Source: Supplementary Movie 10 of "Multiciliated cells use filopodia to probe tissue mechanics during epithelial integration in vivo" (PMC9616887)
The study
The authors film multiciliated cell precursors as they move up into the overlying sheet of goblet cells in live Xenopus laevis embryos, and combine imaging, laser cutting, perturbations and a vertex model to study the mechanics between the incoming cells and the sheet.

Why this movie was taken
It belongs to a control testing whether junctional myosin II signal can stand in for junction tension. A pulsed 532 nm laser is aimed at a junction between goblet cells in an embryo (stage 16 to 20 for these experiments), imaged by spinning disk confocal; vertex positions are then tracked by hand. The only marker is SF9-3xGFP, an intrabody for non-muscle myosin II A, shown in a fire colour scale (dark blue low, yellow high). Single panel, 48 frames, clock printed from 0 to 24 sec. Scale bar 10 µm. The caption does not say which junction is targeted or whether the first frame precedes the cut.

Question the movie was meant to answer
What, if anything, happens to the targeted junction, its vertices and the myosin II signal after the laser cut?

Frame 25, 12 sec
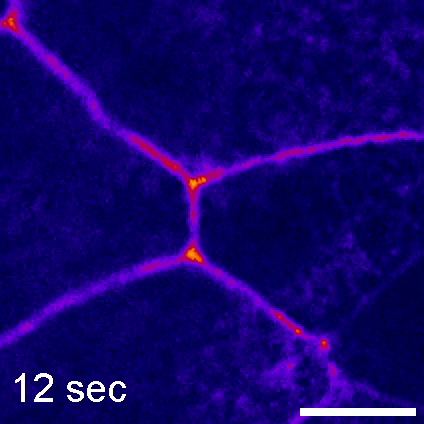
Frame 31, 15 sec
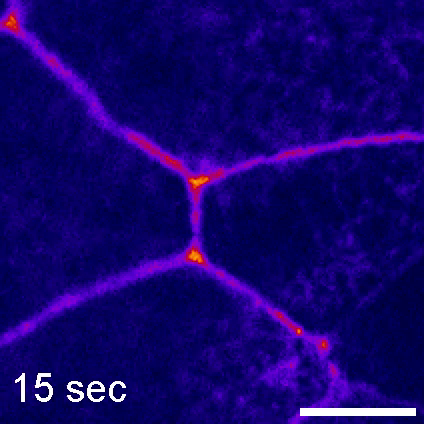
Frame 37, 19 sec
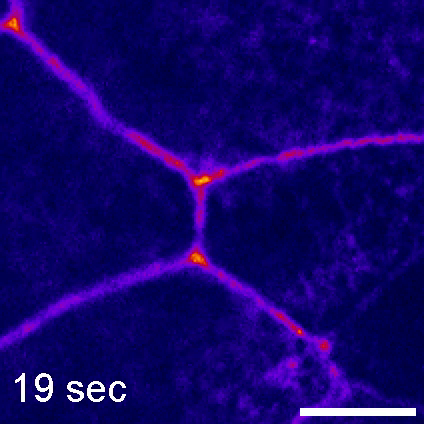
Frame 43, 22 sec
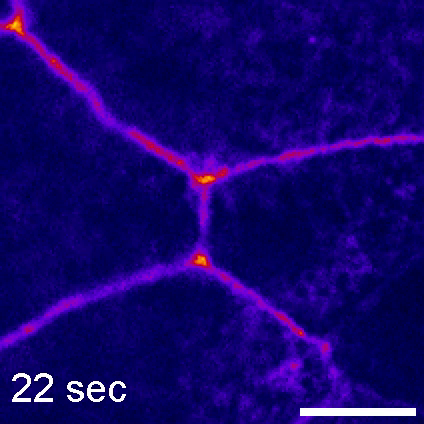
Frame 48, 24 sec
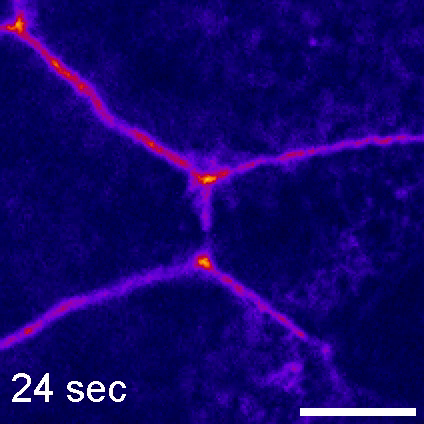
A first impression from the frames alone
Delayed thinning and near-break at the spot that was already myosin-poor before the cut. Frames show: the myosin IIA line survives the fast recoil unbroken. It then fades progressively at one place near the lower vertex and is almost at background there at 24 sec, while the upper half stays visible as a tapering strand. The same place was the dimmest part of the junction at 0 sec. Inference: the laser may have weakened the junction without fully severing it, and the remaining cortex may then have necked and yielded under the neighbours' pull. If so, this is a two-step failure, and the initial recoil could underestimate tension because part of the load was still carried. Alternatives are uneven dilution, bleaching at the laser spot, or focus loss.

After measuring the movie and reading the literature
Laser-hit cell border fades late, without a snap
In one filmed frog skin border (1 of 1), a laser pulse stretched the border at once without a visible break, and over the next 15 seconds its myosin label faded, most strongly beside one corner, with no second jump of the corners to show that it had torn.

This rests on one border in one movie. No membrane or adhesion marker, depth stack, aim point, later frames or second cut is available, so the cause cannot be settled here.

A laser pulse lengthens a short border between goblet cells. Does the border really fade late, near the lower corner? Yes. Its corners start 4.0 µm apart, separate by 1.27 µm within one frame, and creep to 7.2 µm. The myosin line stays continuous through the jump, and its middle is then brighter than before. The lower part relative to the upper falls from 0.76 to about 0.55 within 2 s, holds for about 8 s, then drops to 0.37 and ends at 0.33. The dim spot ends close to background, though not at it. It overlaps the place dimmest before the pulse, but the steepest loss is on the flank nearer the corner, which had not been dim. From about frame 39 the middle fades faster too. The upper part seemed to, but a wider measurement shows its light spreading sideways.

Is this a weakened border necking and giving way? That is not shown. The dim stretch does not narrow, and all eight breakpoint tests show the corners slowing, not speeding up. A break might lie beyond the last frame. Stretching alone falls short late, because length grows about 6% while much more signal goes. General bleaching fails too: three of four uncut neighbours lose only 4-24%.

The fourth neighbour is a warning. The lower-left border, which meets the same corner, loses 57% by peak and 40% by wide integral while broadening, as it would if that side tilted out of focus. Its fade does not speed up late in converted intensity, although it does in a cruder colour sum. An uncut border in Movie 11 also shows a passing dim spot. So dim spots alone do not prove damage.

My best reading, at about 50%, is myosin loss from an overstretched or damaged contact after tension is released, with some tilt. Tilt, defocus or splaying as the main cause has about 25%, and an incomplete cut that later yields about 15%.

Supplementary Fig. 5b displays this same border, unbroken at 0 s and gapped at 15.37 s; the passages read use only initial recoil. The nearest known work describes ablated frog borders peeling sideways. What is left is a modest caution about what 'cut' means in this example, not evidence that tension was underestimated.

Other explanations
1. Local focus loss, tilt or sideways splaying, about 25% as main cause. For: lower-left junction broadens from 0.72 to 1.03 µm and from 0.78 to 1.20 µm as it dims; its loss is smaller by wide integral (40% against 57%) and the upper part's light spreads; left-cell haze falls 19.2 to 15.6. Against: the lower vertex keeps a compact peak and lower-right stays sharp; the lower cut segment still loses 63% by wide integral, and lower-left does not speed up late by converted intensity.

2. Incomplete cut, then necking and yield (first reader), about 15%. For: continuous line after the cut; local loss about 9 s later; the segment below a bright mark lengthens x1.33 against x1.10 above it after frame 21 (soft mark, slope errors 0.012 µm/s). Against: fitted width at the dim site does not shrink (0.72 µm at frames 19-20, 0.74-0.97 late, noisy when faint); separation slows (0.092, 0.081, 0.078, 0.062 ± 0.010 µm/s), and 8 of 8 tested breakpoints give a negative slope change. The movie may end before a break.

3. Dilution by stretching only, about 5%. Total signal is roughly steady from frame 19 to 37, so it may explain early dimming. It fails late.

4. Laser or general bleaching, about 3%. No dip at frame 19; 3 of 4 neighbours lose little.

5. Display, splice or colour-table artefact, about 2%. Frame differences are uniform except at 18-19; the lower-part late fade survives without the colour table.

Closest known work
Nearest: PMC6424563 (opened by passages): Xenopus laevis junctional ablation with E-cadherin; the stubs left after ablation can peel apart and cells separate perpendicular to the junction. Same: a frog contact failing after a cut. Differs: gastrula stage, E-cadherin, sideways splaying. What is left as new: one case of SF9 signal that stays continuous through recoil and fades about 9 s later, mainly beside one vertex; sideways splaying is not excluded.
PMC10366990 (opened by passages): recoil protocol; too-weak laser bleaches without rupturing the cytoskeleton. Same concern about incomplete cuts; Drosophila, and no delayed fade in the passages read.
PMC4775222 (opened by passages): myosin-depleted new edges still retract after ablation, from tension generated elsewhere. Drosophila; no delayed fade in the passages read.
PMC8205493 (opened by passages): mechanical heterogeneity along single Xenopus junctions; cadherin clustering, no cut in the passages read.
PMC5361196 opened; the ablation terms gave no match.

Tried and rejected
Necking: fitted width does not narrow. Second recoil: 8 of 8 broken-line fits show slowing. Dilution alone: rejected late. Global bleaching: 3 of 4 neighbours lose little. 'Whole-junction' late fade: dropped for the upper part after the wide integral. Bright-mark strain: mark pairings differ and slip, weak evidence only. An early pass with a wide low window suggested equal relative fading everywhere; null subtraction and finer bins show earlier, faster loss in the lower part. Straight-line upper-left measurement missed the curved junction; replaced by ridge tracing. Raw RGB sum is not linear in intensity and gives gains where the converted signal falls (mid +36%, lower-left +25%, and only 6% loss in the lower part); it is used only for late slopes and disclosed. Searches found no direct match for delayed myosin loss; they cover only titles and abstracts of open papers.

